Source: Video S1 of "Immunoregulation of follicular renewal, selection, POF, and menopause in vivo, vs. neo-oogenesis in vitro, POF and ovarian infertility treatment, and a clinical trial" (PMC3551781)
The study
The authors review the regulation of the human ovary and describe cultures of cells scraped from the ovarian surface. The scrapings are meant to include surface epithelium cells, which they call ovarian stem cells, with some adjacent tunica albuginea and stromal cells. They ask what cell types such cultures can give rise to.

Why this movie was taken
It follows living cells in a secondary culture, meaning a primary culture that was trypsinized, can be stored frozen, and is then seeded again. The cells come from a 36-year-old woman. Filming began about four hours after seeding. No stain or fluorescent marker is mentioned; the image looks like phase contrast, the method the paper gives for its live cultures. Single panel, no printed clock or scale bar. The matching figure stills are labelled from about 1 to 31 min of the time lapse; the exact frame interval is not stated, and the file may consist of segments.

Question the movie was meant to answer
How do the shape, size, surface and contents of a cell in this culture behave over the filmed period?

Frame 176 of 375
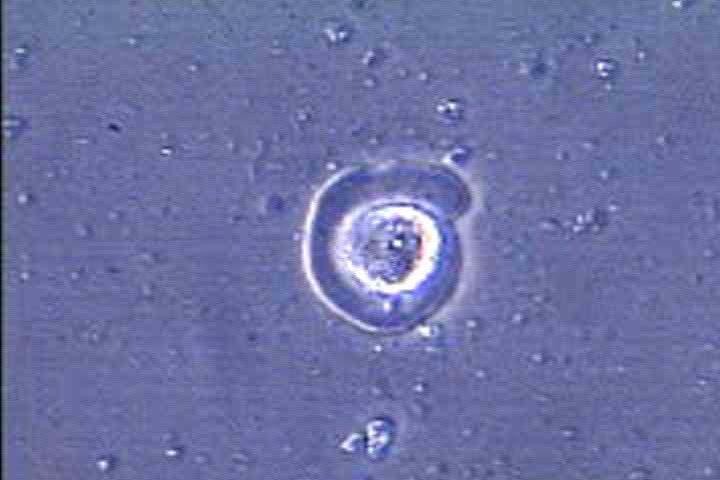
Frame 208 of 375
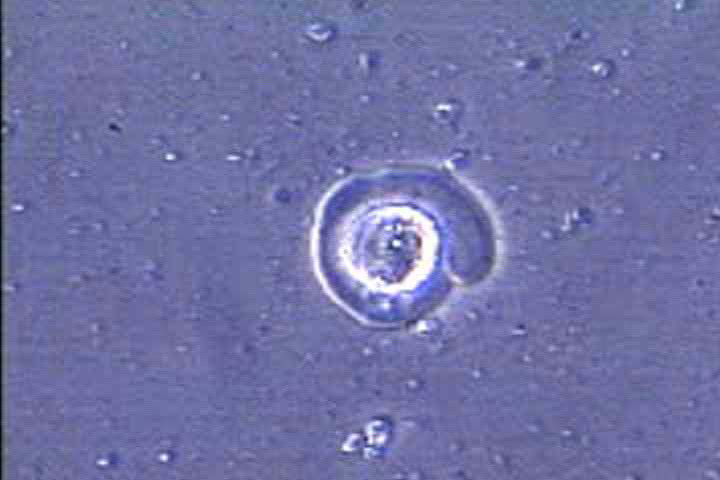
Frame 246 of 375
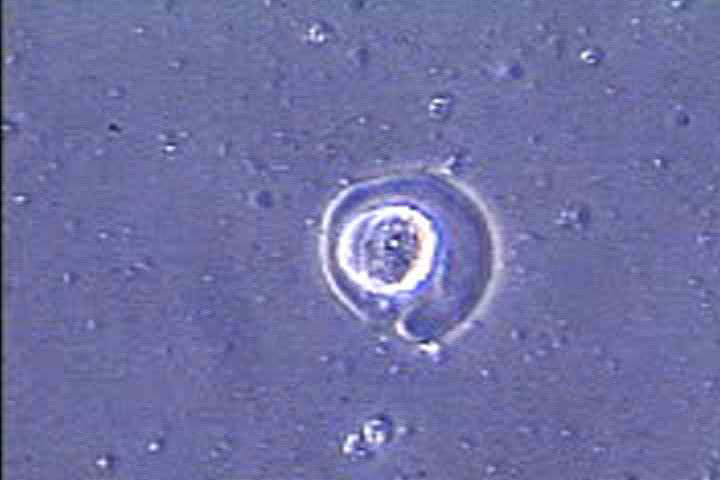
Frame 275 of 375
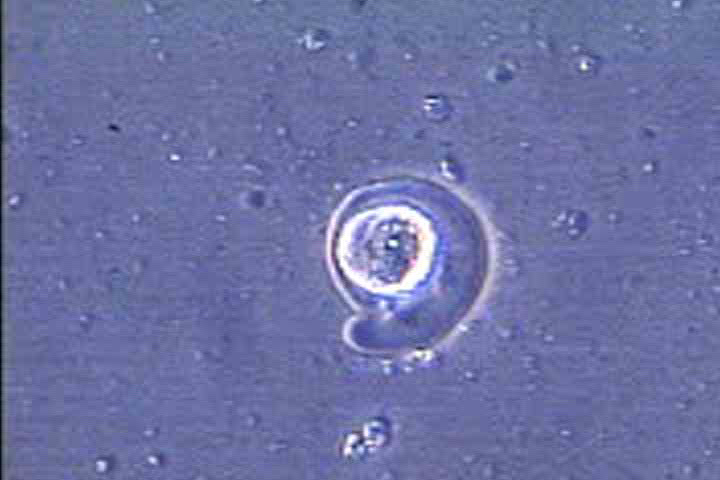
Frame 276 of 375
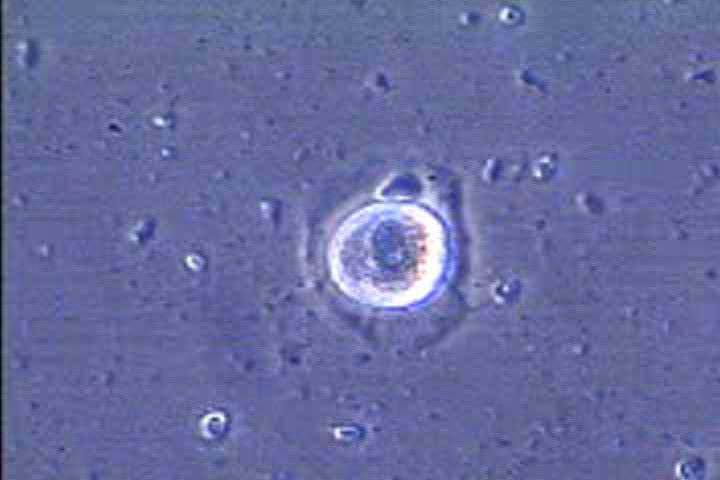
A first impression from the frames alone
One lobe travels around a non-rotating cell as a spiral wave whose tip passes outside its own older margin. Seen: in one uncut segment the blunt tip moves from the upper right flank, down past the lower margin, to the lower left. The overall outline stays about the same size. The bright body inclusion and the granule in the lower margin hold their places. The tip ends as a finger outside the old edge, so the margin forms an open spiral rather than a ring. Known: such circus movements are best described in dissociated embryonic cells. Inference: an adult human ovarian surface isolate that is still doing this hours after seeding is unexpected for an epithelial or stromal cell that should be spreading. It could reflect confined bleb motility, weak adhesion with high contractility, thaw or trypsin stress, or a minority cell type such as a leukocyte.

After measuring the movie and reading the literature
A bulge crawls around a still ovarian cell
In a culture grown from scrapings of a human ovary's surface, one round cell stays still while a clear bulge runs more than a third of the way around its edge and the edge behind it shrinks back, much like the "circus movements" of blebs known from isolated embryo cells; the cause was not tested.

No test of mechanism or cell type is possible on this film: there is no actin or membrane label, no inhibitor, no stated frame interval and only one cell. What follows is shape and motion.

The film follows one round cell from a human ovarian surface culture, about four hours after it was seeded again. Frames 176-275 are one uncut, nearly drift-free run. In it a clear, blunt lobe slides clockwise around a body that does not turn. Tracked in all 100 frames, the tip moves 136 degrees at a nearly constant rate, while the body texture turns by -2 degrees and a granule by 4. A synthetic rotation was recovered exactly. The rotation test did fail in two sampled frames of other segments and matched poorly in 76-125, so I claim a still body only here.

The movement looks like a transfer of material. By frame 256 the sector behind the lobe has lost 41% of its area and the lobe's sector has gained 34%, while total outline area varies by 7%. Later areas could not be measured. Seams stay fixed inside the lobe near 130 and then 180 degrees, and it ends as a finger outside the old margin. The open spiral is real, in one segment of one cell.

Lobe tips move clockwise along the margin in 3 of 7 segments; in a fourth, a tail swings the other way. The other two videos show surgery in the frames viewed, so there is no repeat or control.

The best reading, at about 75%, is a circus movement: a bleb whose front peels while its rear is rebuilt. Isolated zebrafish embryo cells on non-adhesive substrate show blebs that travel round the circumference by uneven actin assembly at the neck, and that paper uses the name. A lateral actin wave remains possible, about 20%. Apoptosis is unlikely because the lobes are dark and the body stays whole, though in human stem cells dynamic blebs belong to the first hour after plating and apoptotic ones come later, which counts somewhat against me at four hours.

The source paper's Fig. 15 shows the tail, the "multiple cytoplasmic eruptions" and the final cell, and reads them as oocyte development. The travelling lobe is not described in the passages found. The film does not show what the cell is. What is left as new is the setting, not the behaviour. Its value is caution: ordinary bleb dynamics could produce these shapes. An actin label, a myosin inhibitor and marker staining of the same cell would decide.

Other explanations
1. Lateral actin wave or travelling lamellipodium, about 20%. For: flat skirt, steady angular speed; travelling perimeter protrusions are reported (PMC3914813, abstract only). Against: smooth blunt finger, no ruffles seen, overlap outside its own old margin, fixed internal seams. Not excluded without F-actin.
2. Whole-cell rotation, under 2% for 176-275. Against: body -2 deg, granule +4 deg, tip +136 deg.
3. Apoptotic blebbing, under 5%. Against: lobes are dark and the body does not fragment; in PMC6414319 (human embryonic stem cells) dynamic blebs are dark, apoptotic ones bright. For: that paper puts dynamic blebs in the first hour and apoptotic ones after 90 min or more, and this film starts at about 4 h. No viability marker here.
4. Splice, drift or focus artefact, under 1%: no cut, about 1 px drift.
5. Oocyte differentiation (authors' reading): a different level of explanation; this film neither supports nor tests it. Surface epithelium, stroma, leukocyte and germ-like cell cannot be told apart.

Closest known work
Nearest: PMC2994655 (opened, passage): isolated zebrafish prechordal plate cells on non-adhesive substrate; some blebs "propagated around the cell circumference by asymmetric assembly of the actin cortex at the bleb neck", called circus movements, with an older citation. Same: bleb going round a rounded isolated cell. Left as new: the setting only (one cell from an adult human ovarian surface culture) and the measured overlap outside the old margin; I cannot say that overlap is new, as I could not read the classic embryology papers.
PMC6414319 (opened, passages): freshly plated human embryonic stem cells show dark dynamic blebs within the first hour, formation about 8 s, retraction about 22 s, fewer on laminin. Differs: no travelling bleb in the passages read; here filming starts at about 4 h.
PMC3863412 (opened, passages): Xenopus germ cells with bleb-like protrusions; no circus movement in the passages.
PMC3914813 and PMC4395349 (abstracts only): perimeter-travelling lamellipodia; cryoprotectant blebbing.
PMC9337749, PMC4328143, PMC12273642, PMC4749172 (opened by word search): no match. PMC3989058: reference-list hits only.

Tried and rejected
Threshold segmentation of the outline leaked and was discarded. The dynamic-programming outline failed after frame 257 and some rays failed in a check, so area at 266-275 is not claimed. Dating the frame interval from debris steps was dropped as evidence. Persistent handedness is rejected: 3 of 4 moving segments go clockwise, the tail goes the other way, and all are one cell. Rotation was not judged in segments where the body-texture match was poor. Ten open-access word searches; most hits were off topic.

